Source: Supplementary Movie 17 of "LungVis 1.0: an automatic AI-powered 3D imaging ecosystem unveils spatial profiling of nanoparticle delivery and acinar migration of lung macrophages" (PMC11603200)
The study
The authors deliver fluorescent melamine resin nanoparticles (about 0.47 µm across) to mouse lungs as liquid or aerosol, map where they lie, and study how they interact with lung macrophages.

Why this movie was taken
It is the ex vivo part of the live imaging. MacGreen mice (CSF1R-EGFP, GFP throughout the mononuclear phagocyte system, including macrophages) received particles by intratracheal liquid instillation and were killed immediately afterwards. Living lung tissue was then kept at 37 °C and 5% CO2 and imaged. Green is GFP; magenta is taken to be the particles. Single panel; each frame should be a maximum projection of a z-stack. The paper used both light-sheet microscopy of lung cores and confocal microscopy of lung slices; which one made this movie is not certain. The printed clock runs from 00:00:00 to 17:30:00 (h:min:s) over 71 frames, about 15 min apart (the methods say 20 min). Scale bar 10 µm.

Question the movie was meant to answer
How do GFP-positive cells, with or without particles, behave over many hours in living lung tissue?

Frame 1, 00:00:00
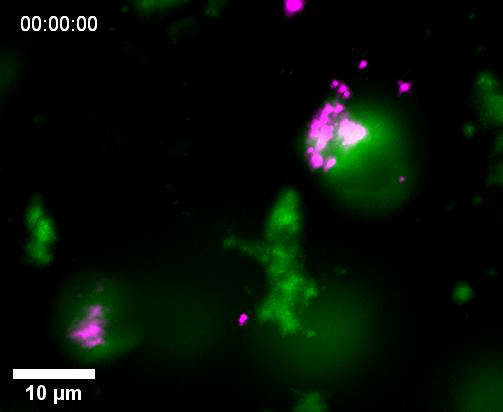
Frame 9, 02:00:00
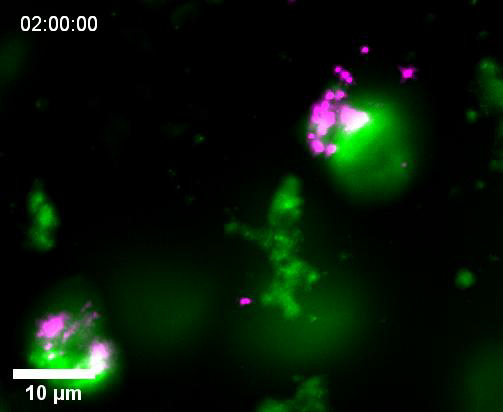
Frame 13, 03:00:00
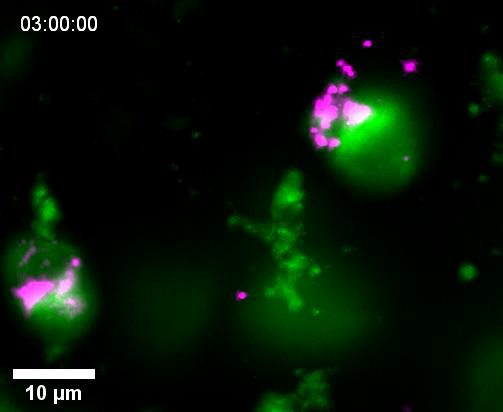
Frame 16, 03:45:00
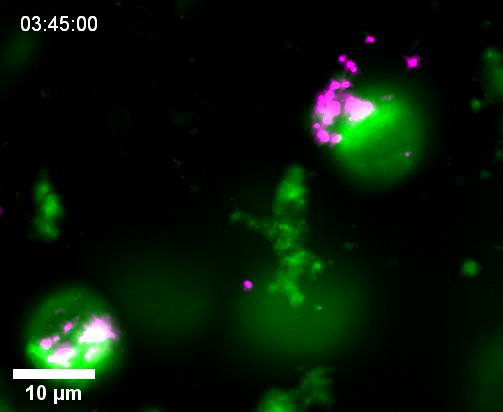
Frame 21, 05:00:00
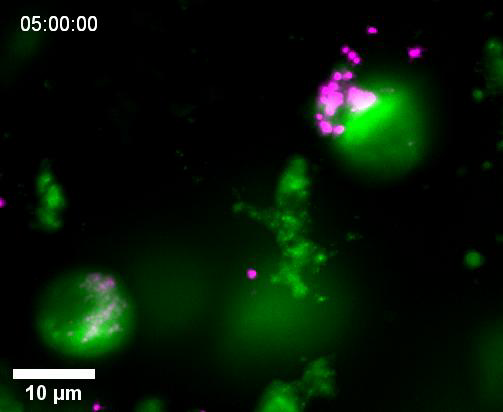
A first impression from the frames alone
Particles on both sides of a reshaping cell stay locked to each other for 17.5 hours. Seen: the lone particle keeps nearly the same offset from the crescent from start to end (within a few tenths of a micrometre by eye), although the outline between them goes from round to angular. The clump shifts only slightly from the crescent. In the mobile cell, cargo rearranges within 15 minutes. Known: internal phagosomes normally move along the cytoskeleton. Inference: most of this cell's particles are probably attached to a fixed surface such as epithelium or mucus, or this cell has arrested phagosome transport. The C-shaped crescent around a GFP-poor gap might trace the edge of an unlabelled cell or an alveolar pit.

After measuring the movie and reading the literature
Particles stay put around a reshaping lung macrophage
In one movie of living mouse lung tissue, the particles around and over one stationary macrophage kept their arrangement to within about half a micrometre for 17.5 hours while the cell changed shape; many may simply be stuck to the tissue, but the movie cannot show which are inside the cell.

Two limits come first. This is one cell in one movie, and whether its particles are inside or outside it cannot be tested: there is no z-stack, membrane or epithelial marker.

A loaded macrophage in the upper right stays in place while another crawls elsewhere in the field. The first reader noticed that the stationary cell's particles keep their arrangement. They do. After removing drift, the lone particle shifts by 0.2-0.4 µm over 17.5 h and the clump by 0.05 µm; 23 of 23 bead features in and near the cell stay within 0.3 µm rms, though the search window limits that count. Meanwhile the GFP outline moves by up to 1.5 µm, partly perhaps through focus. The measurements can see motion: the crawling cell's pattern changes between frames (0.68 against 0.99), and faint spots at the stationary clump's tip wander over more than 1 µm, which argues against general transport arrest, if they are one object.

The first reader proposed attachment or arrested transport. Three of four particle groups outside any GFP outline are as still as the crescent, and the crescent beads look like them. Adhesion to the alveolar surface is therefore my best reading for the crescent, at about 55%. Several results weaken it. The fourth outside bead jitters over 2-3 µm without leaving. The lone particle's slow drift resembles the free particles', but also the cell edge's, and changes over ten frames follow neither; it is dim and slightly GFP-coincident, so its position is undecided. The crawling cell's cargo also becomes stable (0.92) once that cell settles, so quiet cargo in a resting cell would look much the same. And in vivo most particles are engulfed by 24 h, whereas this crescent is unchanged at 17.5 h. The clump overlaps the brightest GFP and is best taken as cargo, but is saturated. An unlabelled cell or pit behind the crescent is untestable.

The source paper shows this cell in Fig. 6f but marks and discusses only mobile ones. It reports free particles on septa and a stationary macrophage minority. Sessile alveolar macrophages and pausing or slow phagosomes are published elsewhere. A second cell beside a bead cluster appears in one still; Movie 16 offers no match and its free particles were too poorly tracked to help.

What is left as new is a measured fixity around one cell. The observation is sound, ordinary, and unexplained between adhesion and quiet cargo. It would matter only if 3D stacks with a membrane marker showed that a living cell could reach these beads and left them uneaten.

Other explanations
1) Quiet intracellular cargo in a non-migrating cell, about 25%. For: the 1 mobile cell's cargo also becomes stable (0.92) once it settles; phagosomes can pause or move only slowly. Against: 1 µm phagosomes in culture shuttle over micrometres. 2) All particles in one cell with arrested phagosome transport, about 12%. For: 23 of 23 features still. Against: tip spots move; 3 groups without any cell are just as still. 3) Dying or dead cell, about 8%. For: rounded, non-migrating, no uptake. Against: GFP mean retained (86 at start, 100 at end), outline and tip spots change. 4) Display or registration artefact: rejected; moving and still objects are separated after the same registration. 5) Crescent traces an unlabelled cell or pit: cannot tell, no marker.

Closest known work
Nearest: PMC11603200 (opened), the source: same cell shown, free NPs and stationary macrophages reported; left new is only the measured fixity of the particles around one cell. PMC12890529 (opened, passages): alveolus-adherent sessile alveolar macrophages in live lungs; same kind of non-moving cell, no particles followed in the passages read. PMC12594175 (opened, passages): macrophages crawl to deposited NPs and take them up; opposite behaviour. PMC5719076 (opened, passages): 1 µm phagosomes shuttle, 2 µm ones pause most. PMC9512794 (opened, passages): about 30% of phagosomes show only slow movement. PMC1524958 (abstract only): motion of magnetic particles in human lung macrophages.

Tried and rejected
The lone particle following tissue rather than cell: not supported (10-frame differences; detrended correlations 0.1-0.4). An affine tissue map only cut its rms from 0.16 to 0.14 µm. Raw slow-drift correlations were dropped as evidence because the GFP edge also correlates. Tracking the upper crescent end first gave a 1.77 µm range from identity switching. Movie 16 free-particle pairs varied by 0.56-1.6 µm rms, limited by defocus and lost beads, and do not support fixity. GFP level could not decide inside versus outside.

